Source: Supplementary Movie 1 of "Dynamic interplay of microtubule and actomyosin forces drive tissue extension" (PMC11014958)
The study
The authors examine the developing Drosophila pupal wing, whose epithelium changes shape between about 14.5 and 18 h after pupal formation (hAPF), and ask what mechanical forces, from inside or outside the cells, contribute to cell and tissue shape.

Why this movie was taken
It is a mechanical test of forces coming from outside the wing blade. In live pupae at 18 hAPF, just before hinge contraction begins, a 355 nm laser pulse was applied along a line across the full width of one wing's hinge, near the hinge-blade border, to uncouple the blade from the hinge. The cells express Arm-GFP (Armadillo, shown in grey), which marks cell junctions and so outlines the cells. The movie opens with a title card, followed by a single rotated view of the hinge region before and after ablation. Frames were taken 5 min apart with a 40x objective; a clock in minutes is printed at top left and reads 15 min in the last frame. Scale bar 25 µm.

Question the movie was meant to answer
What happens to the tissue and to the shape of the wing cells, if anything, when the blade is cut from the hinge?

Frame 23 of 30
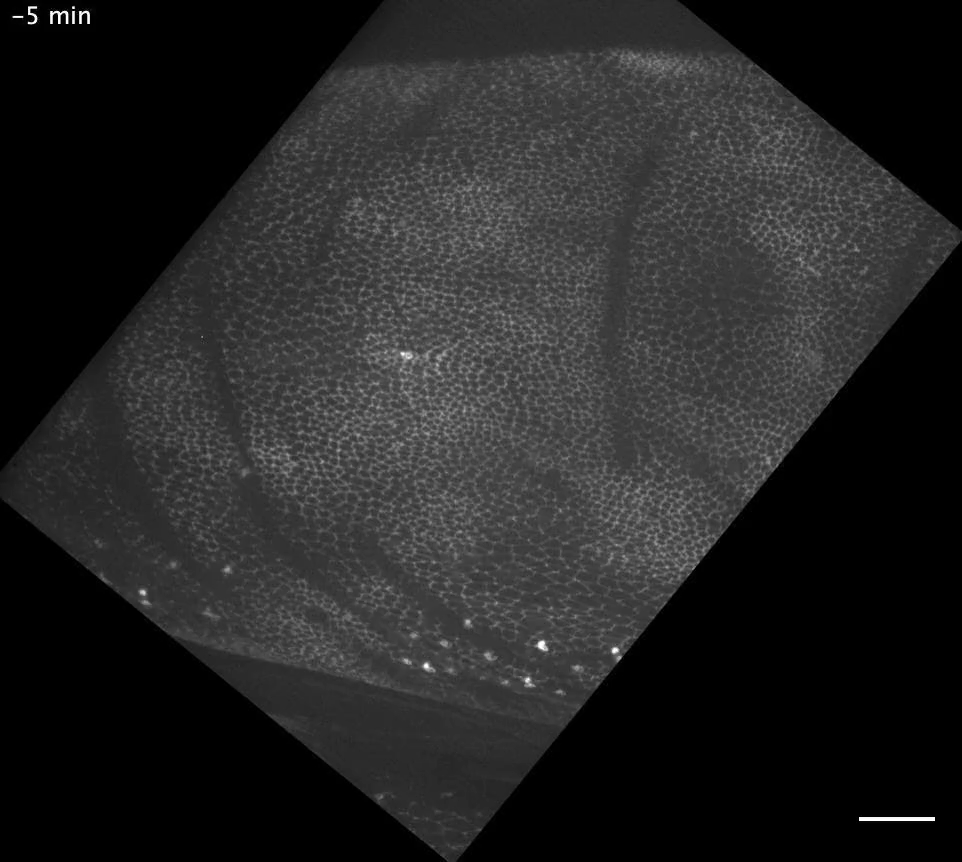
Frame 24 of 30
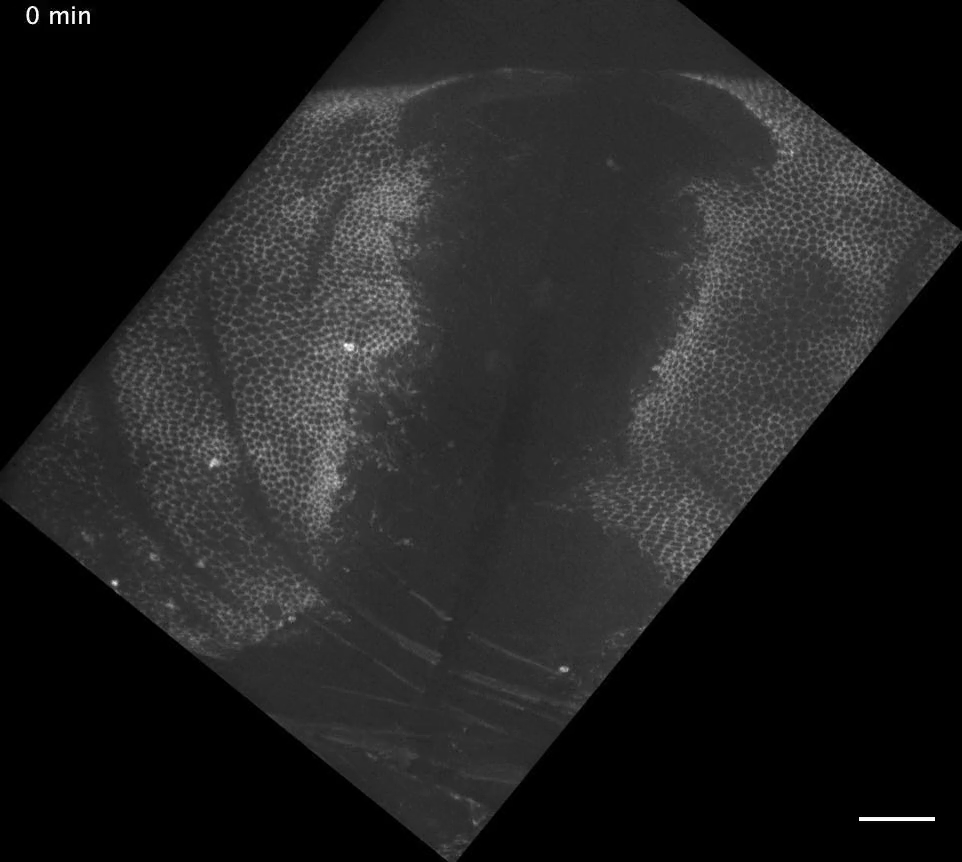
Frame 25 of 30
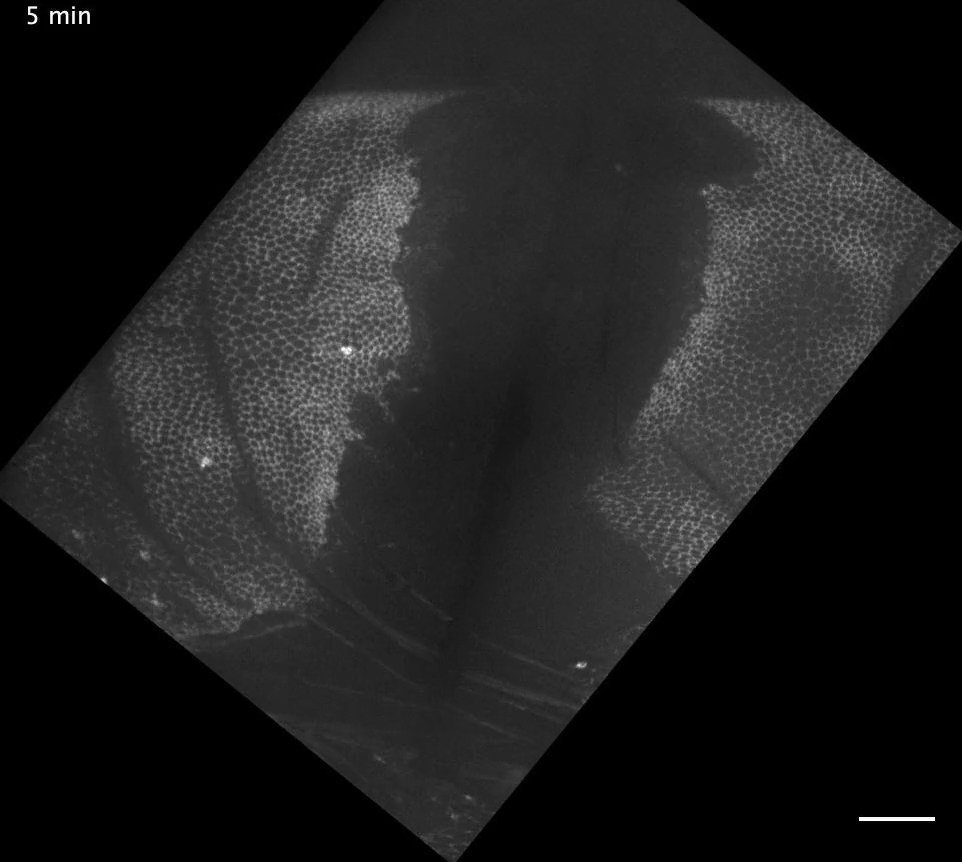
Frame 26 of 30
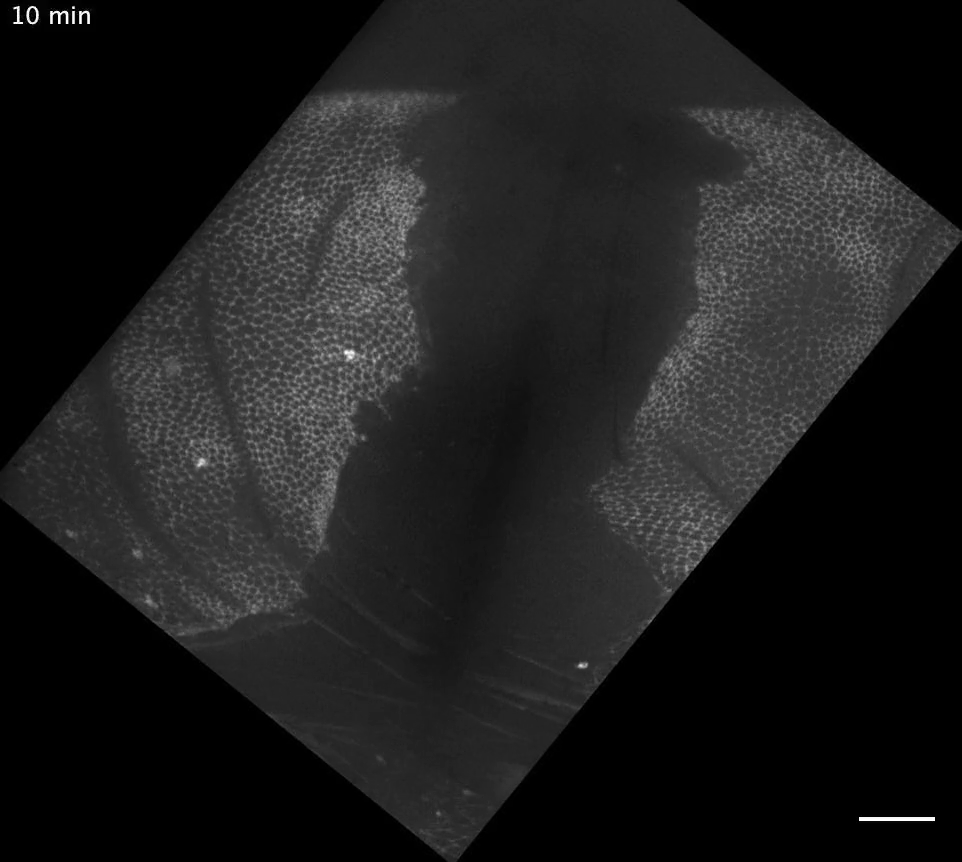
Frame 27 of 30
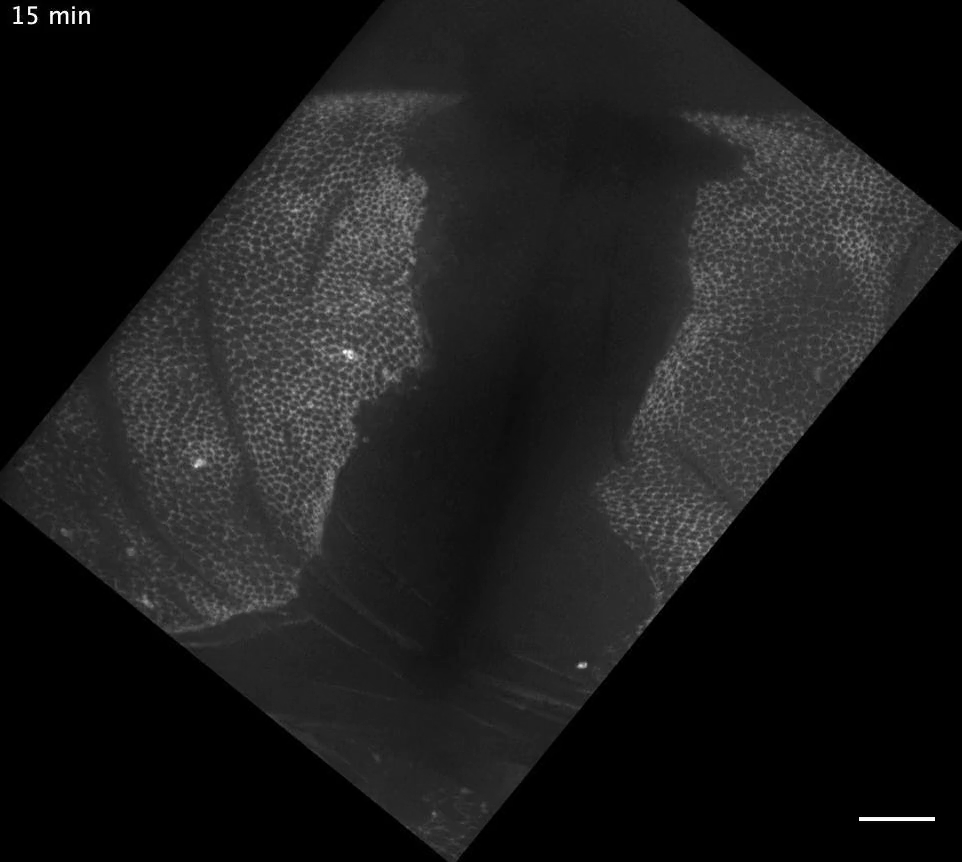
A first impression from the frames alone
Wing edges shift inward and the gap flares at both ends, suggesting tension across the wing's width or higher tension along its edges. Seen: after a cut meant to release load along the wing's length, the lateral edges beside the wound lie further in than before. The gap is also widest near the two wing edges and keeps widening near one of them while its middle slowly narrows. Known: the epithelium can be anchored to cuticle at its margin by Dumpy matrix, so stress need not be uniaxial. Inference: the wing edges may carry more load than the middle, or the cut may have released lateral anchors so that the sheet also narrows. A sheet released only along its length would not be expected to narrow. Sinking, tilt, fluid loss or greater laser loss at the edges could give the same picture.

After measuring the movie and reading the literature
Cut wing shrinks lengthwise, perhaps slightly across
In one fly wing cut across its base, the tissue beside the wound shortened by about 11-16% along the wing and, in most but not all places, by a few percent across it, while the extra-wide wound ends cannot be shown to mean stronger pulling at the wing edges.

Limits first: this is one wing, one time step, with no depth, no sham cut and no usable fixed landmark. The cause of any narrowing therefore cannot be settled.

Does the tissue narrow when the hinge is cut? Tracking cell patterns from before to just after the cut, the left flap (hinge side, judged from Supplementary Fig. 2c) shortens 15.5% along the wing and 2.4% across it; the right flap 11.1% and 3.7%. A mirrored-image null passes 2 of 336 points and artificial warps are recovered to 0.2 percentage points across the wing. Lengthwise shortening appears in 22 of 22 blocks; narrowing in 19 of 22, beyond 1% in 15. Three left blocks widen, and the left lower third widens by 3.7%. A tilt of 11-16 degrees would mimic the narrowing.

Do the edges move in? The left upper edge does, 6-8 µm beyond bulk motion in 7 of 7 columns, but no more near the wound than away from it. The right upper edge moves mainly with its flap at first (0.5-4.8 µm excess, 3 columns), then creeps to about 17 µm by 30 min. The left lower edge shows no excess away from the wound and 3-12 µm toward it. The right lower edge is outside the field. So the sighting is partly right: clear immediately on one edge, near the wound on a second, and mostly delayed on a third. The later edge motion is not matched by bulk narrowing, which is small and on the right reverses.

Is the gap flared by higher edge tension? At 0 min it is 105-114 and 97 µm at the ends against 64-82 µm mid-wound; afterwards just the lower end widens, while the upper end narrows. Traced back from the nearest tracked cells, tissue is unaccounted for in excess at 4 of 4 end rows (54-66 µm) against 22-36 µm in 12 of 12 others, and recoil has no peak at the two ends. Lost, folded or hidden tissue is the likelier cause, but rim cells were not tracked, so rim-only recoil remains possible.

The paper uses the cut only to say cells stayed elongated an hour later, and its figure shows edges and gap without comment. Loaded lateral margin anchors are known from direct margin cuts (PMC4574473), and blade stress turns lengthwise between 16 and 20 hAPF (PMC7617321). What is left is a small new case, immediate two-axis strain beside a hinge cut at 18 hAPF, which needs repeats with fast stacks.

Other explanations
For the narrowing (shares sum with the 50% above):
1. Tilt, rolling or sinking of the flaps, about 40%. For: a 2-4% narrowing needs only a 11-16 degree tilt and the margin is curved. Against: outlines stay sharp; long-axis shortening would need 27-32 degrees. Not excluded.
2. Drift, rotation or tracking error, about 10%. For: right flap moves 9-17 px downward as a block, and drift could not be measured. Against: drift makes no strain; synthetic warps recovered.
For the flares (with the 55% above):
3. Real extra tension along both rims, about 15%. For: upper-left rim moves 7 µm beyond bulk; rim untracked. Against: left recoil is level across the width (0.013, 95% -0.001 to 0.024) and right recoil falls from upper to lower side (-0.143), so no rise at both edges within the tracked area.
4. One-sided larger recoil at the upper edge, about 15%. For: the right gradient. Against: absent on the left; tracked rows 144-452 only.
5. Wound healing, continued sinking or bleaching, about 15% overall. For: lower end widens and right upper rim moves mostly after 0 min while bulk strain is small. Against: flares are already there at 0 min.

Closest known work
Nearest: PMC4574473 (Etournay 2015, opened). Same: cutting the margin-cuticle matrix makes the epithelium retract within seconds anteriorly, posteriorly or distally; anterior and posterior links bear load; its model has side springs. Differs: margin cuts at 22-24 hAPF. It also severed wings between hinge and blade at about 16 hAPF and reports no immediate shrinkage of blade area, against roughly 14-18% local area loss beside the cut here at 18 hAPF (local tissue versus whole blade, so not a strict conflict). Left as new: only the immediate two-axis strain and edge motion beside a hinge cut at 18 hAPF, in one wing.
PMC7617321 (opened): circular cuts in the blade; stress isotropic and minimal at 16 hAPF, lengthwise at 20 hAPF. Differs: small blade cuts, no edge profile.
PMC10843330 (opened): isotropic and anisotropic blade stress by circular ablation, during elongation flows. Differs: local site, later.
PMC11806038 (opened): forceps hinge detachment at 20 hAPF lowers stress anisotropy, cell area and eccentricity. Differs: read out hours later.

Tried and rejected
Plain template matching 23->24 failed (median correlation 0.31); replaced by stretched and rotated templates and region growing. Static-corner drift test too weak. First edge comparison mixed border-limited columns; redone with one rule and exclusions, which cut the right upper excess to 0.5-4.8 µm and showed no excess at the left lower edge away from the wound. Row 510 at 0 min and border columns unusable. 'Flares are proven lost tissue' rejected because rim cells are untracked. Segmentation counts drop 529 -> 476 and 411 -> 369, so only its direction is used.

